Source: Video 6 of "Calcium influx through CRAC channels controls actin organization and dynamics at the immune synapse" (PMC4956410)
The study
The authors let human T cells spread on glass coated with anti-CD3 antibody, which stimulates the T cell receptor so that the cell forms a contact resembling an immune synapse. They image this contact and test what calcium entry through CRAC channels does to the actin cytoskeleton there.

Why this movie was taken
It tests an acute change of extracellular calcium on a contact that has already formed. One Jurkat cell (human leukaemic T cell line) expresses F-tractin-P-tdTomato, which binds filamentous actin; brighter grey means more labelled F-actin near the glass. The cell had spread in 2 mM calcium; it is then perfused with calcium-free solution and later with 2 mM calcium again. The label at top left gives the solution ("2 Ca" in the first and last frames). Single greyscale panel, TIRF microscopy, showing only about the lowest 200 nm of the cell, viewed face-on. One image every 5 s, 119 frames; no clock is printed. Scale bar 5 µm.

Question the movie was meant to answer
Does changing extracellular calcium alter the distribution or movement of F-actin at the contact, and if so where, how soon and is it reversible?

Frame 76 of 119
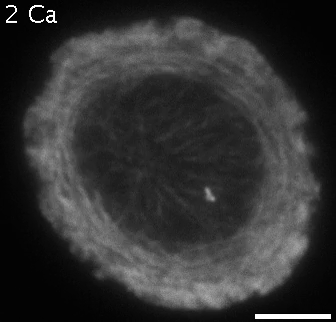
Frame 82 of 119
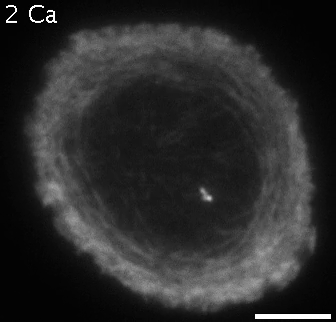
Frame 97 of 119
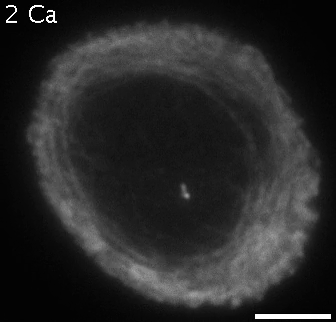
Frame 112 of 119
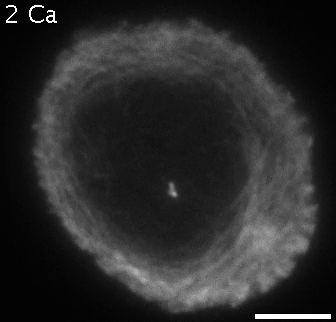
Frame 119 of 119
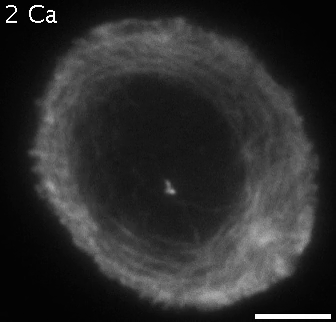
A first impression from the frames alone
The focus starts travelling about a minute after calcium returns, in two runs at roughly flow speed, once the filaments around it have gone. Seen: the focus stays within a few tenths of a µm through both solution switches and through the fastest flow (frames 70-78). It then moves about 2.2 µm across the clearing between about frames 82 and 105, with a pause near frames 92-98, and afterwards almost stops. By my rough reading of the sheets each run is about 20-25 nm/s, close to the ring's inward flow, yet little F-actin is visible around it. The movement starts as the last radial central filaments fade (frames 76-82), and it heads away from the flank where the ring is widening. Inference: the central net may have held the focus, and its calcium-dependent removal released it to a pull from something unlabelled, such as microtubules with dynein, or to a push from the asymmetric ring. If calcium acted directly on the pulling motor, the lag should be shorter. Established: in T cells the centrosome moves toward the synapse centre by microtubule and dynein pulling.

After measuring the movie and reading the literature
Bright spot glides after calcium clears surrounding actin
In one T cell, one bright two-lobed spot of actin label that had been creeping slowly slid about 2.3 µm across the contact, starting about a minute after calcium was restored and close to when the actin around it had nearly gone, and then almost stopped; why it moved is untested.

What cannot be tested comes first: one focus made one run in one cell. Nothing labels microtubules, organelles or the centrosome, no inhibitor was used, and none of five other movies contains a comparable focus (maximum contrast 0.45-0.62 in four, against at least 1.56 in the resampled positive control; the fifth is thresholded). Cause and mechanism are therefore open.

The travel is real. The focus has two lobes about 0.5 µm apart that keep their spacing while turning, like a rigid body. In frames 81-105 it moves 2.35 µm almost straight left, most cleanly in 81-92 (1.44 µm, 26 nm/s, straightness 0.92), then slows to 4 nm/s after 105. Whole-cell registration excludes stage drift, and no earlier 50 s window starting up to frame 69 exceeds 0.67 µm.

The timing is loose. Label around the focus falls below half its excess at frame 76 and a tenth at 81. The run begins at 81, with a bootstrap range of 77-84. So it starts around clearing, but 'once the filaments have gone' is not resolved.

Two claims fail. The focus was not parked: it crept 1.04 µm left in frames 56-79, starting without calcium. Two separate runs are not established; the second is largely a 0.33 µm hop at 103-104, and break-points depend on the model.

Release from a tether is possible but several measurements oppose it. Jitter does not rise on clearing and is lowest at the end. The focus nearly stops in cleared surroundings. An earlier partial fall in local actin came with a move in the other direction. In Fig 5A another cell keeps a central focus in 0.5, 0 and 5 mM calcium with only about 0.5 µm shift by eye; still times are not given, so this is weak.

Ring push is also weak: the ring's speed is similar, but its inner edge is 3-4 µm away and on the right keeps advancing after the focus slows. Calling the focus the centrosome is conjecture: the EB1 aster in Video 5 has no matching focus, and here filaments converge about 4.5 µm away.

The paper shows the focus in Fig 3A, before most of its travel; no text or figure I saw discusses it. The nearest paper, PMC6608937, already links actin clearance to centrosome movement but finds calcium dispensable for clearance. What is left as new is a single event, worth a modest note.

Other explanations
1. Continuation of the leftward creep or spontaneous stop-start motion, timing coincidental (about 28%). For: creep from about frame 57, one event, a second focus-bearing cell (Fig 5A) shows no large shift by eye between 0 and 5 Ca stills (about 0.5 µm relative to the outline; still times not given). Against: the 50 s displacement is twice the earlier maximum.
2. Push or carriage by the asymmetric ring or contracting clearing (about 12%). For: similar speed, direction away from the widening right flank, and ring flow slows in several sectors after 105 when the focus slows. Against: the inner border is about 3-4 µm away; the focus changes fractional position in the clearing from 0.70 to 0.56; the right border's radius still shrinks from 5.9 µm (105) to 4.9 µm (119) after the focus has nearly halted.
3. The focus is the centrosome, centred by dynein (about 8%). For: two lobes about 0.5 µm apart; distance to the clearing's centre falls from 3.5 to 2.3 µm. Against: no microtubule label; no distinct F-tractin focus at the EB1 aster in V5 (1 cell, by eye); central filaments converge about 4.5 µm away, which itself is not proven to be the centrosome.
4. Stage drift, refocus or lobe-switch artefact (about 2%): excluded by registration and two-lobe fits.

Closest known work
Nearest: PMC6608937 (opened): synaptic F-actin clearance promotes dynein accumulation and jasplakinolide blocks centrosome reorientation. Same: actin loss permits movement of a central body. Differs: initial polarisation, labelled centrosome; and it finds calcium dispensable for clearance, which speaks against calcium as a general gate.
PMC4956410 (source, opened): calcium-driven loss of central F-actin and restart of flow in this cell; no tracking of the focus found.
PMC4802043 (opened, passages): centrosomal Arp2/3 F-actin tethers the centrosome to the nucleus in lymphocytes. Differs: tether to the nucleus, B-cell model, no calcium switch.
PMC8873515 (opened, passages; review): centrosomal actin clearance in T cell polarity.
PMC6261991, PMC7817182: search results only, not opened.
Left as new: one in-plane run of one unidentified F-tractin focus after acute calcium readdition.

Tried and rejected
Brightest-pixel tracking (lobe switching) replaced by two-Gaussian fits. First outline threshold failed after frame 80; replaced in a check. Stage drift rejected by registration. Simple carriage by the clearing rejected by fractional position. Two-run model not preferred. Raised jitter after clearing not found. Focus as hub of central filaments rejected. Contrast test for V12 and V2 crashed in a check and was completed, with resampled Video 6 as positive control, in a check. Motion after the earlier partial actin fall (frames 36-40) was in the opposite direction. Track before about frame 13 is unreliable.

